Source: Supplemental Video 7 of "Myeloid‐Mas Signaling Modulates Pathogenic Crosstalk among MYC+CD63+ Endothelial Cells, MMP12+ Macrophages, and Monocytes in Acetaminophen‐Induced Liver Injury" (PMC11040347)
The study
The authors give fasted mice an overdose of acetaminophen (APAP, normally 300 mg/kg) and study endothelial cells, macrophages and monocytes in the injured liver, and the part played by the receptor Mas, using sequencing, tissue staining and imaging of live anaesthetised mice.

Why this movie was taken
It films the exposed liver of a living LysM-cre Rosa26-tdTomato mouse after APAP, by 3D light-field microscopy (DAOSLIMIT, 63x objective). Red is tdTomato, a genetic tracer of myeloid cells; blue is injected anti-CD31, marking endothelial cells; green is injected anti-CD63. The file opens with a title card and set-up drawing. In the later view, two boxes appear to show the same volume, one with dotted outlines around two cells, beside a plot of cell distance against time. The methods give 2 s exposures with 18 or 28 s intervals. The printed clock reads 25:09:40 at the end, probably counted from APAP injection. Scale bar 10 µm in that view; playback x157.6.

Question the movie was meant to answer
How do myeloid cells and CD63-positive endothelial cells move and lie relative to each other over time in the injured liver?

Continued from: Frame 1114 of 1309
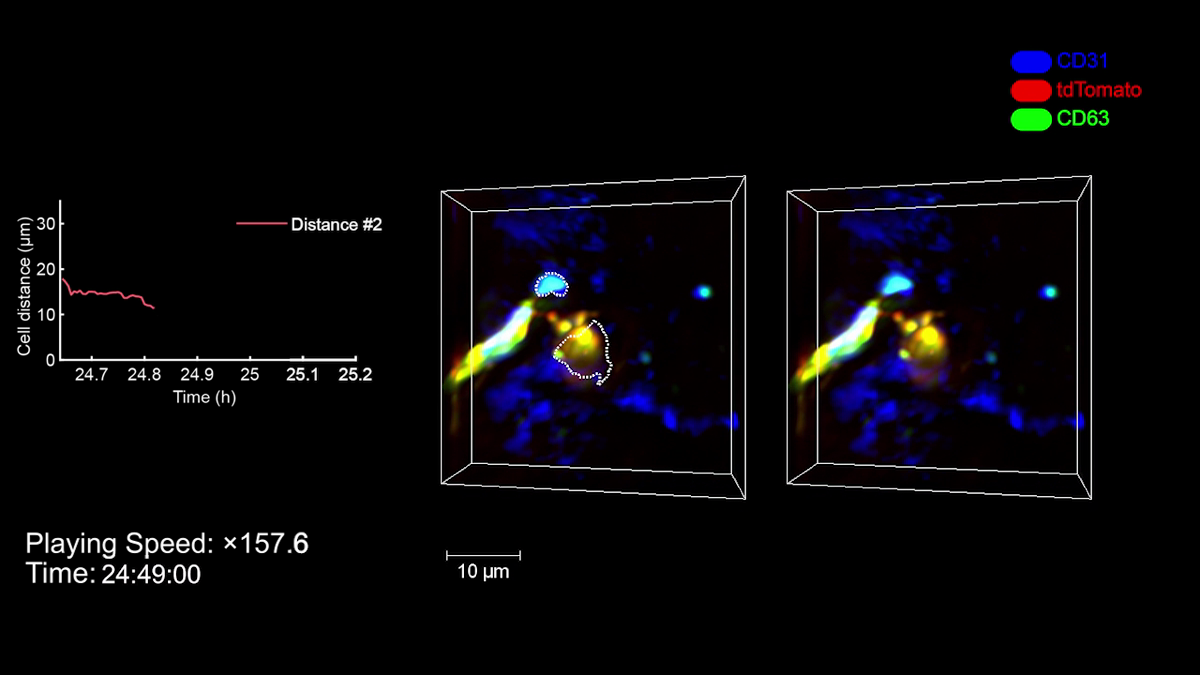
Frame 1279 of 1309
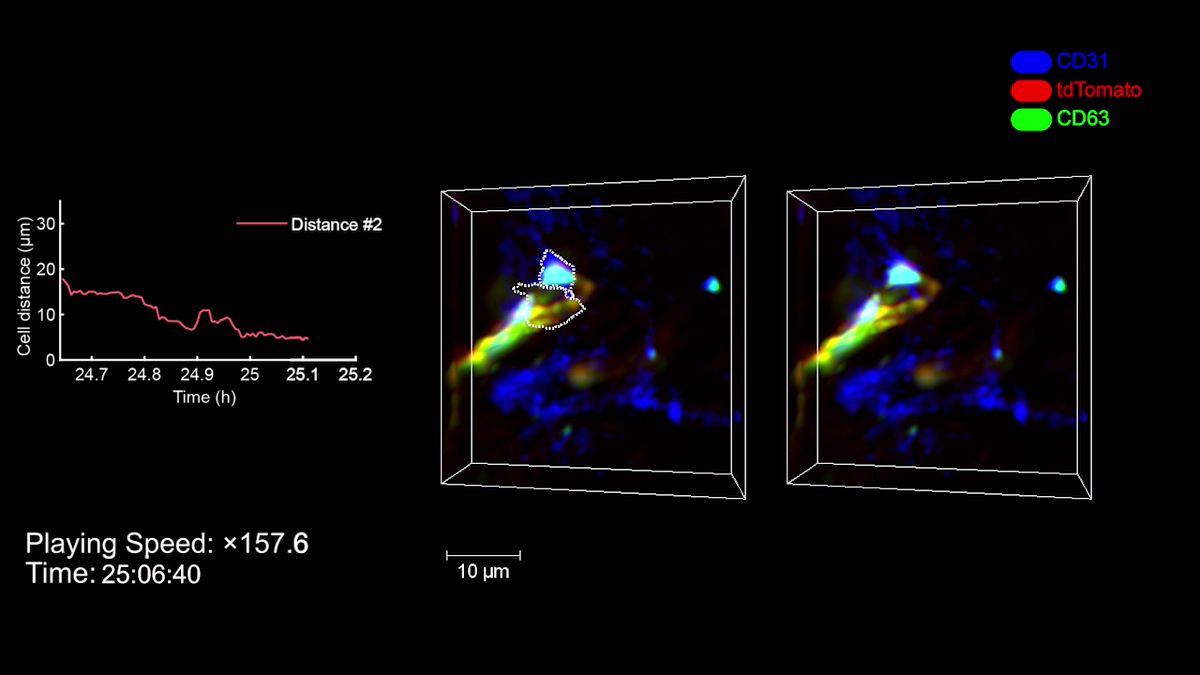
Myeloid signal settles against the CD63/CD31-positive tip, turning pair #2 from approach into sustained proximity, though perhaps not by the cell first tracked. The outline spreads to take in the whole mottled body by 24:50 as the distance falls from 11 to about 9 µm, then to 7 by 24:53. The rebound to 11 µm near 24:55 need not mean detachment, because the outline then covers only the lower, rounded part of the mass. Distance reaches about 5 µm around 24:59 and stays there for more than six minutes.

The body is largest near 24:54, then shrinks steadily through a curved process and a lobed fringe to a thin wedge along the shaft by 25:06:40. Such gradual flattening fits adhesion, probably through integrins; equally, the body may have withdrawn. The outline now includes the upper end of the shaft, which lay close to the tip before any approach, so part of the short distance may belong to that older structure.

The tip dims further until 24:52, then regains roughly its 24:39 size by 25:05. This looks like recovery from covering or a depth change, not new CD63 exposure.

An elongated tdTomato body lies beside the CD31 strand from about 25:05 and another passes at the volume's edge, so other myeloid cells still visit.

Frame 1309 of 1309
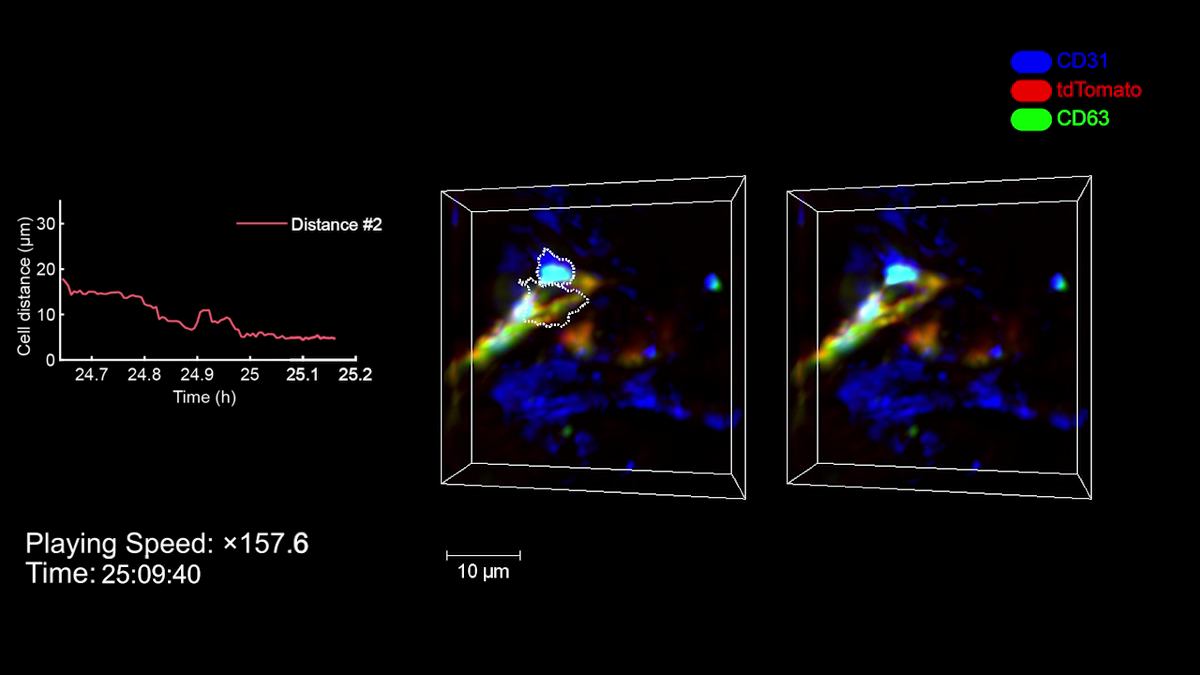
The myeloid process holds its place against the CD63/CD31-positive tip to the end, so pair #2 stays near 5 µm for about ten minutes after the approach. The wedge of tdTomato/CD63-positive process still reaches the tip's side and the tip barely moves, which would fit adhesion, perhaps through integrins. Contact remains unproven. The outline still takes in the upper end of the shaft, which was beside the tip from the start, so the plateau cannot be credited to the cell that approached.

Other myeloid cells stay mobile nearby. The body near the CD31 strand shifts a few micrometres toward the small CD63/CD31 spot by 25:07:20 and fades by 25:07:40, by leaving or changing depth. Myeloid signal then gathers around that spot from about 25:08 and thins by 25:09:40, while another tdTomato-rich body brightens from 25:09:00 between the spot and the shaft. These may be recruits sampling the endothelium, or one cell changing place.

Across both pairs, myeloid cells linger for minutes to hours near CD63/CD31 sites, but proximity alone does not show that CD63 holds them.

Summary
In the acetaminophen-injured liver, myeloid cells crawl, lodge and reshape within a CD31-lined vessel network. From other work, dying hepatocytes and chemokines draw such cells in. About a day after the probable overdose, elongated CD63-rich cells hold position as resident macrophages would, while stretched cells shift up and down one vessel branch from 24:41 to about 25:28. By 26:13 tdTomato signal has risen across the wide view, most at the CD31-poor end, where a dense band forms. Recruitment is likely.

In pair #1 (24:00 to 26:13), a compact myeloid cell reshapes around a small CD63/CD31-positive partner at about 2 to 8 µm until 25:15. It then shifts its mass across the partner, and the distance settles at 9 to 11 µm while an edge stays beside it apart from a brief gap. In pair #2 (24:38:40 to 25:09:40), myeloid signal nears a CD63/CD31 tip from about 18 µm, rebounds once near 24:55, and stays near 5 µm from about 24:59. The partners move little.

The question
The movie answers partly. Myeloid cells move and reshape while the CD63/CD31-positive sites stay nearly fixed. Some linger near these sites for minutes to two hours (frames 553 to 895), some approach (1114 to 1279), and others pass within a minute or two. Not every site holds a myeloid cell (910, 940).

It does not prove contact, adhesion or signalling. Pair #2 is the weaker case: its outline moves from a faint cell to a brighter body that formed separately, and ends over a shaft that lay beside the tip from the start. The small partners could be platelets or labelled fragments, and tdTomato cannot separate monocytes from macrophages. Most bright CD63 lies in tdTomato-positive areas, so antibody uptake or signal leaking between channels needs excluding. With two pairs and no uninjured or CD63-blocked liver, neither the injury's effect nor CD63's role can be judged.

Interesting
1. Shared docking site. A second myeloid cell stretched onto pair #1's partner by about 25:52, as the first drew back briefly, and myeloid signal gathered at another CD63/CD31 spot near 25:08. Certain sites may present chemokine or adhesion molecules. Confidence is low to moderate. Compare visits with randomly placed sites, then block P-selectin or CCR2, using CD41 to exclude platelets.

2. Influx where CD31 is poor. Bright tdTomato more than tripled in area there by 26:13. Monocytes and neutrophils gather in centrilobular necrosis in other work [PMC5451509], so this may be a necrotic zone. The rise is clear; its cause is uncertain, since imaging injury or drift could contribute. Add a cell-death dye, a zonation marker and a sham-treated liver imaged equally long.

3. Uneven myeloid CD63. Stationary cells near the vessels were CD63-rich, some beaded, while mobile cells were often dimmer; but stationary cells at the CD31-poor end were dim too. Macrophage lysosomes or antibody uptake, or unequal antibody delivery, could explain this. The difference is moderately clear. Test with isotype antibody, Fc block and Clec4F, Ly6C and Ly6G labels.

